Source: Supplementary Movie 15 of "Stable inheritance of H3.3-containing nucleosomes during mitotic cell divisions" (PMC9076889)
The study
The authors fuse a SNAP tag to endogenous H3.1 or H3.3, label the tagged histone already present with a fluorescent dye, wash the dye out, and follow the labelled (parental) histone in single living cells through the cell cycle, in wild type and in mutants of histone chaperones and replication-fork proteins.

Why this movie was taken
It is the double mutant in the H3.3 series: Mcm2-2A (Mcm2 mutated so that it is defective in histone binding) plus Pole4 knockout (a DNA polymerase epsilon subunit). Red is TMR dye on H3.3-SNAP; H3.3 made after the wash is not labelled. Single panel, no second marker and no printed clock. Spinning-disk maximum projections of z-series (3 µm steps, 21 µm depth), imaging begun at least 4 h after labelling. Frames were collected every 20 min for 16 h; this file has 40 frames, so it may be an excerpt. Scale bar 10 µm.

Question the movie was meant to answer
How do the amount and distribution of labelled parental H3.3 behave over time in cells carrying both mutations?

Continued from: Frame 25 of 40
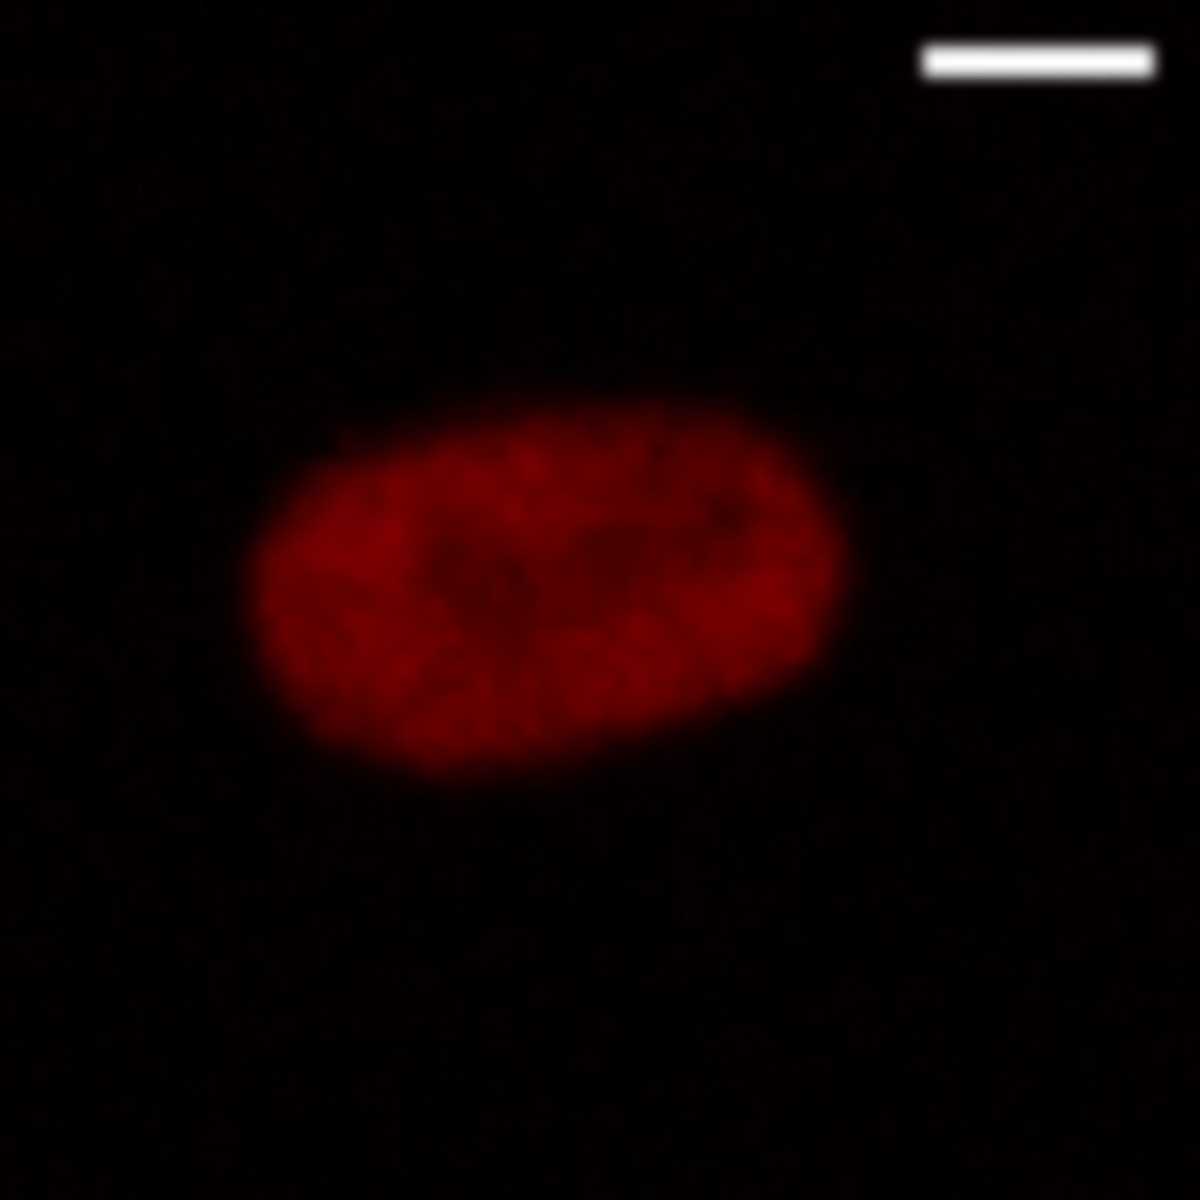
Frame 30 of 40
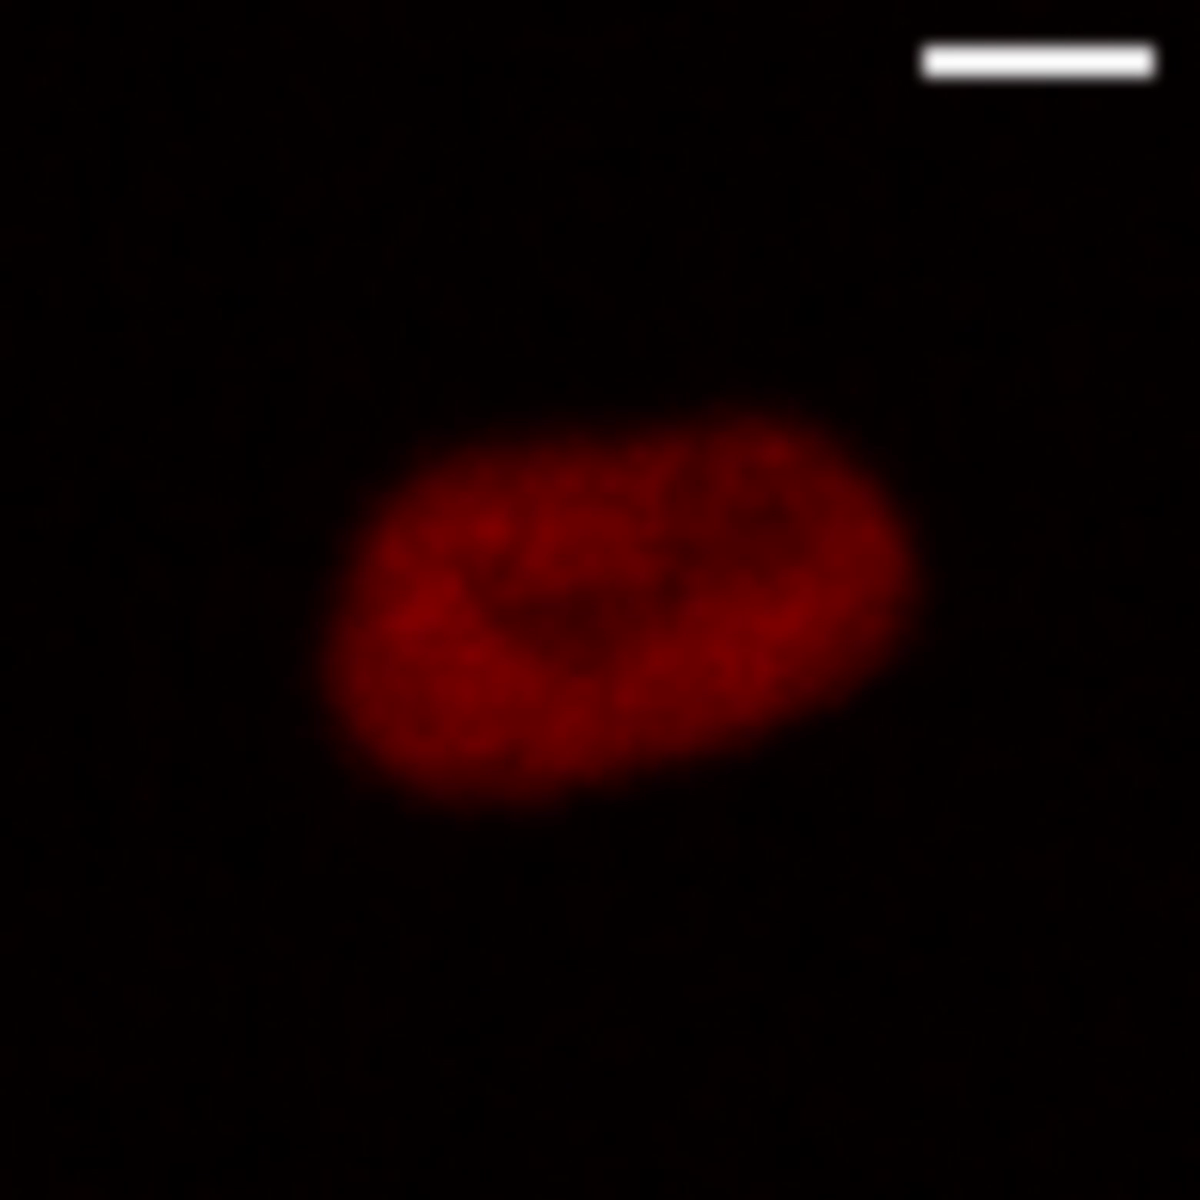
The interphase nucleus holds its enlarged size but keeps changing shape. After a shift of about 3 µm in the first interval it mostly stays in place, narrowing and lengthening to about 27 µm, then shortening slightly and broadening to about 15 µm again, with a faint dip along one flank. The projected area ends close to where it began, so the earlier enlargement is sustained but no longer clearly continuing. The cell could be late in S or in G2, though area alone cannot stage it.

Parental H3.3 brightens slightly while the nucleus is narrow and, once it has widened again, ends about 4% below its earlier level over the same area. So small a decline across roughly 100 min argues against rapid eviction, while slow turnover or bleaching would both fit. The weakly labelled central patch persists, beside a fainter one toward one end, as expected for nucleoli. If frames are consecutive, the cell has spent over nine hours undivided, which is not unusual for mouse stem cells, whose reported cycle is about 11–14 h in serum and LIF, with a G1 of about 2 h [PMC6541595]. A G1 that short would put most of this time in S and G2.

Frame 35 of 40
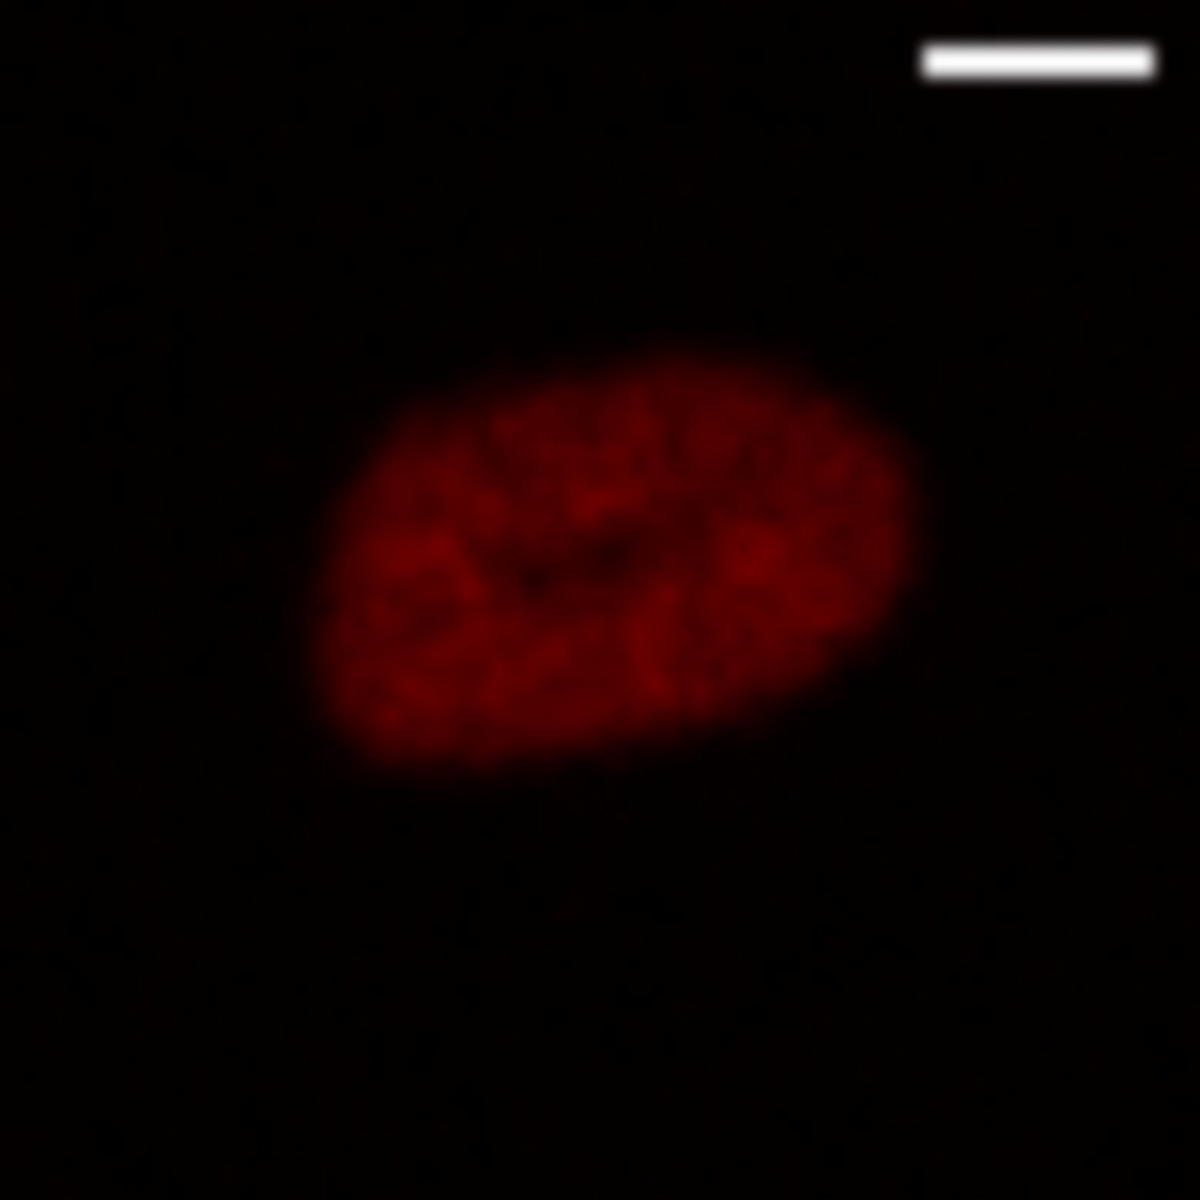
The chromatin may be starting to reorganise toward mitosis, though the cell is still in interphase or at most very early prophase. Over the last two intervals the fairly even H3.3 label becomes coarser, and by the end short bright strands and clumps stand between dimmer gaps. The weakly labelled central zone shrinks from a broad patch to a narrow, irregular one. Early chromosome condensation, with nucleoli beginning to break up, would produce both, and would fit an enlarged nucleus after about 11 h without division if frames are consecutive. A sharper focal plane or a turn of the nucleus could also do it, and no separate chromosomes are visible.

The flank dip comes and goes, leaving a smooth oval about 27 by 16 µm that has moved only about 2 µm.

Parental H3.3 dims by about 14%, mostly early on, while the projected area grows by about 11%. Further spreading or swelling of the nucleus therefore accounts for most of the fall. The remaining few per cent leaves room for slow turnover, replication-linked loss or bleaching, but nearly all the old histone appears to be still in the nucleus.

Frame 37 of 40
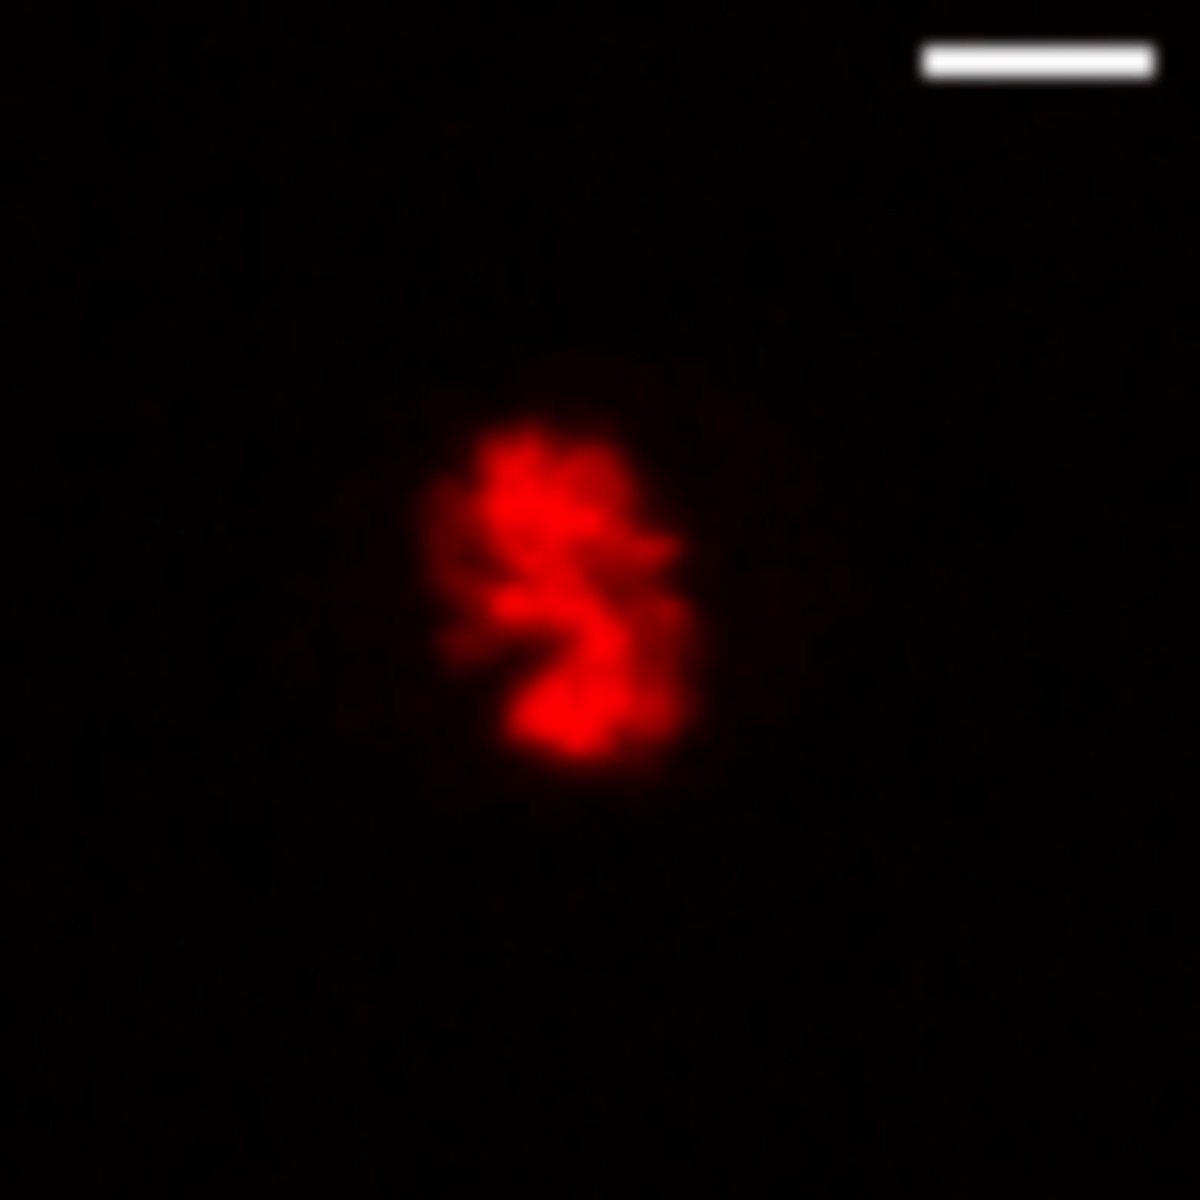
The cell has entered mitosis: its chromatin has condensed, and the chromosomes are gathering in prometaphase or near metaphase. One interval earlier the H3.3 label was only coarser, with bright spots between dimmer gaps in a still intact oval about 24 µm long, which supports early prophase in my last note. By the next frame, the oval outline and nucleolar zone have gone, leaving an irregular mass about 14 by 11 µm with projecting arms. Nuclear envelope breakdown and spindle capture of kinetochores probably happened between the two, though neither is labelled. The mass lies across the former long axis, so the spindle may lie along it.

Parental H3.3 brightens sharply because condensin-driven compaction concentrates the dye, not because histone is added; near-saturated pixels prevent comparing totals. Abundant old H3.3 therefore remains on mitotic chromosomes despite both mutations, although partial loss is not excluded. The faint surrounding haze could be scattered light or a little unbound histone.

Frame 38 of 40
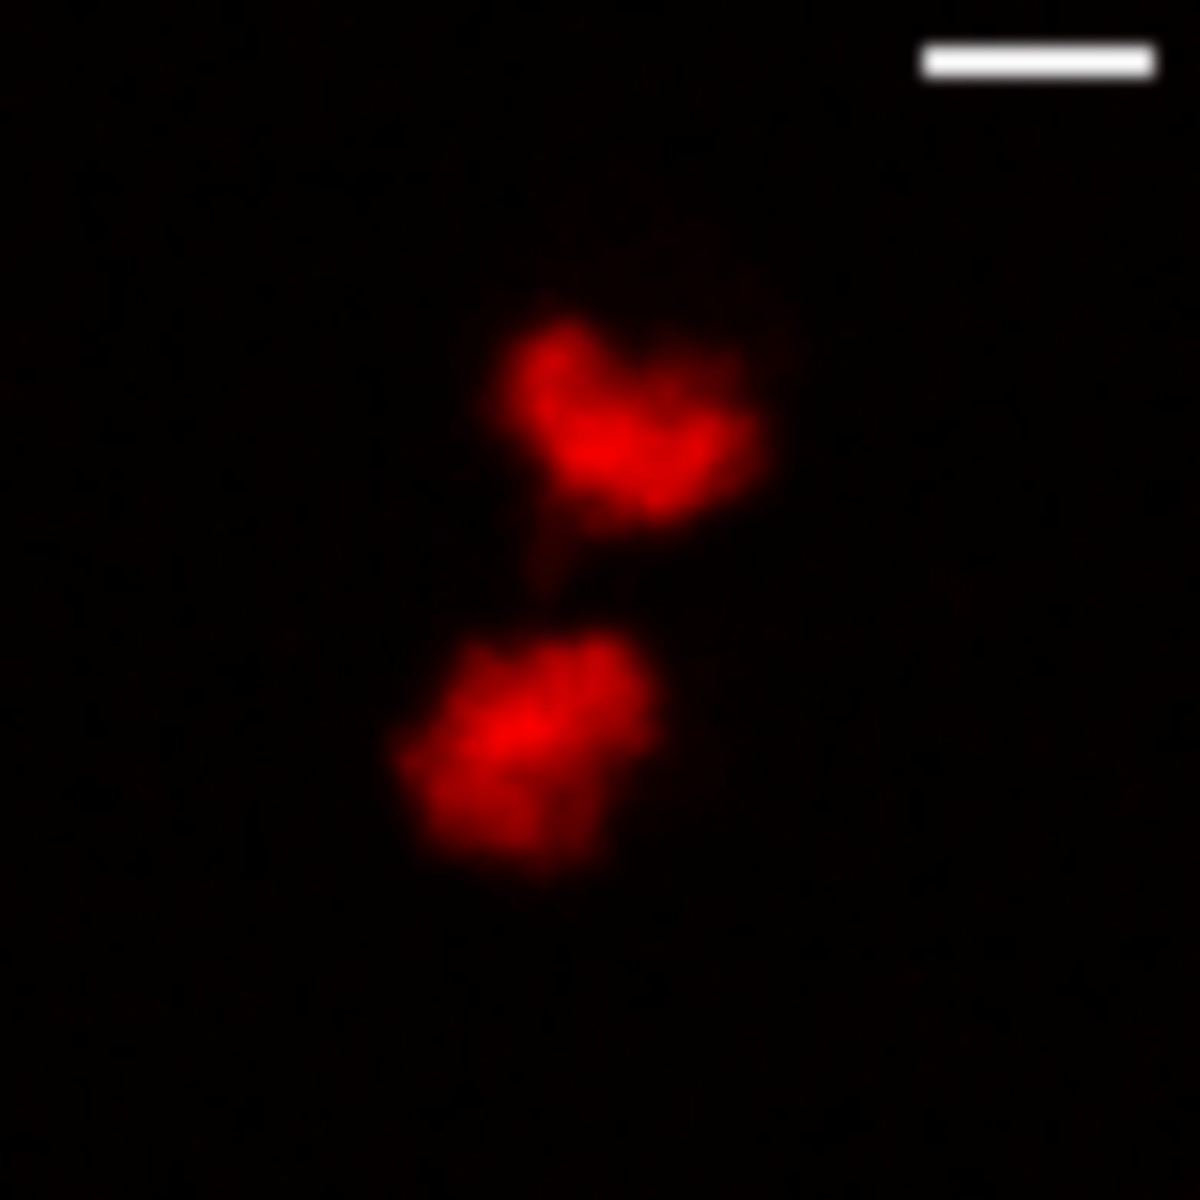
The cell has segregated its sister chromatids: two separate chromatin masses, each about 11 µm long and 7–8 µm wide, now lie about 14 µm apart. This is probably telophase, after cohesin cleavage and spindle elongation, although the spindle and cleavage furrow are unlabelled and anaphase fell between frames. One mass is notched on the side facing away from its sister, as when chromosomes curve around a spindle pole. The line joining them runs about 30° from the long axis of the earlier mass and about 60° from that of the former nucleus. A finished metaphase plate should split across its long axis, so either the chromosomes were not yet in a plate in the last frame, or the spindle or the separating daughters have since swung round. My guess about spindle direction is therefore not supported, but it is not ruled out.

Parental H3.3 goes to both daughters in nearly equal amounts: brightness summed over each mass agrees within a few per cent, and together they hold about 95% of the signal seen just before mitosis. Old histone travels with both chromatid sets despite both mutations. Each mass is slightly dimmer than the metaphase-like mass, as expected from halving and beginning decondensation; loss is not needed to explain it.

A faint strand trails from one mass across most of the 4–5 µm gap and fades out just short of the other. It may be a lagging arm or thin bridge, or a little label outside the chromosomes, and it cannot be attributed to the mutations from one cell.

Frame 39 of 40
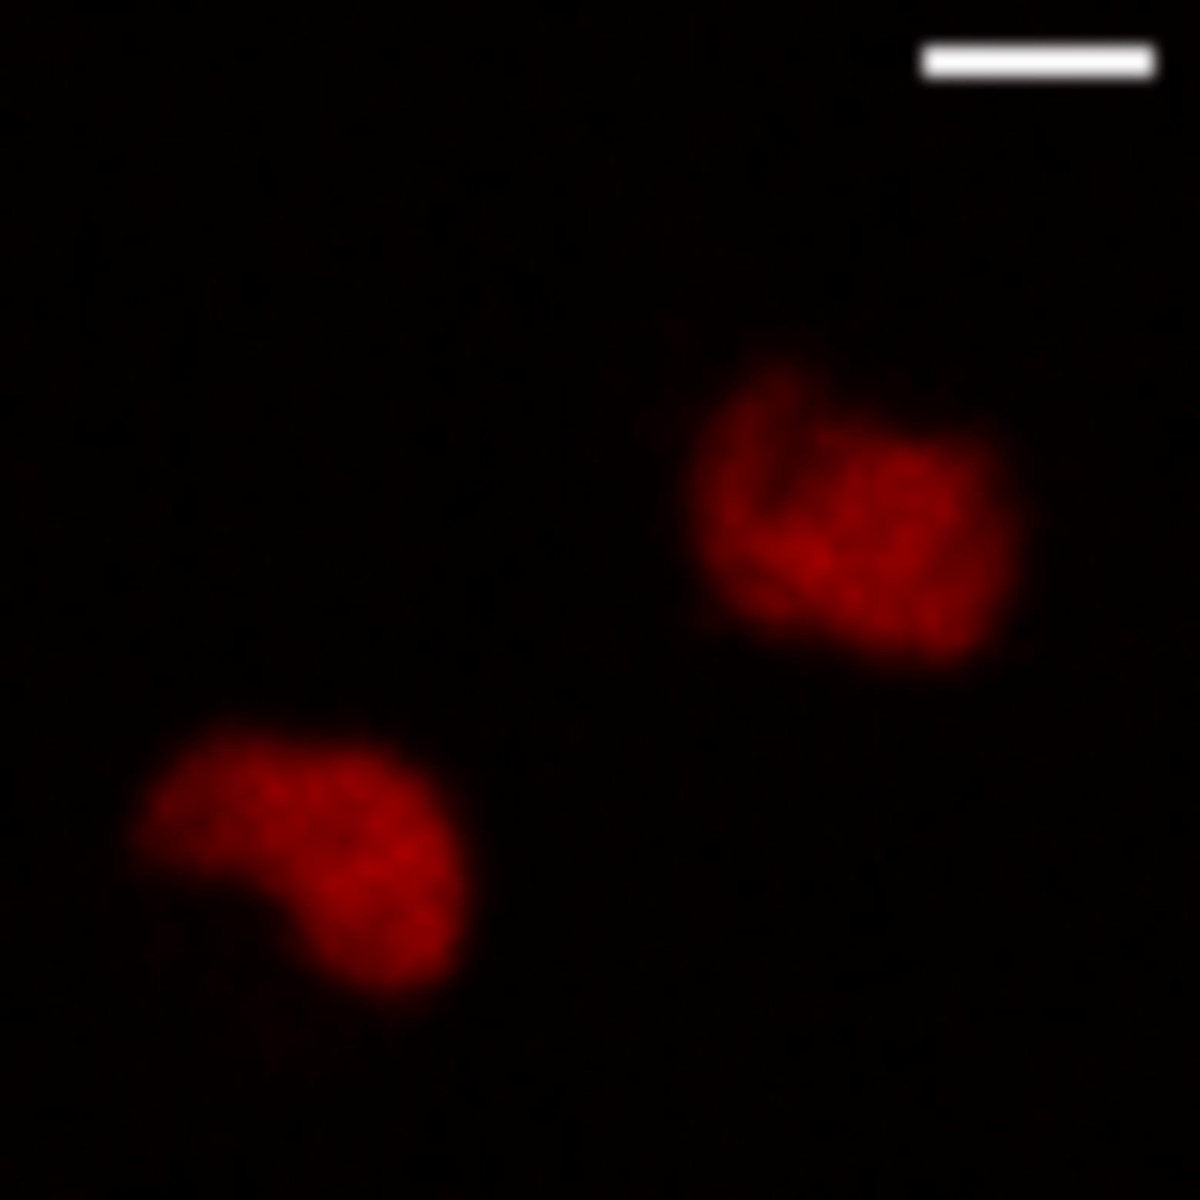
The daughters are leaving mitosis: their chromatin is decondensing into early G1 nuclei, now about 15 by 9–11 µm with smoother edges and finely mottled H3.3 in place of dense clumps. Nuclear envelopes are probably re-forming, though unlabelled. The nuclei have also moved from about 14 to 26–27 µm apart, and the line joining them has swung by roughly 40°. Late spindle elongation could contribute, but so much separation and turning probably also reflects daughter cells respreading and crawling apart after furrowing.

One nucleus has become bean-shaped, hollowed on the side away from its sister, and the other keeps a cleft, mostly sideways to it. Chromosomes packed around the former spindle poles can leave such hollows.

Parental H3.3 dims by about 30–40% in the two nuclei while staying similar between them. Their areas grow by some 40–80%, so the summed signal in the pair is essentially unchanged: the chromatin has opened and spread, and no histone need have been lost. The faint trailing strand is no longer detectable, so a persistent chromatin bridge looks unlikely.

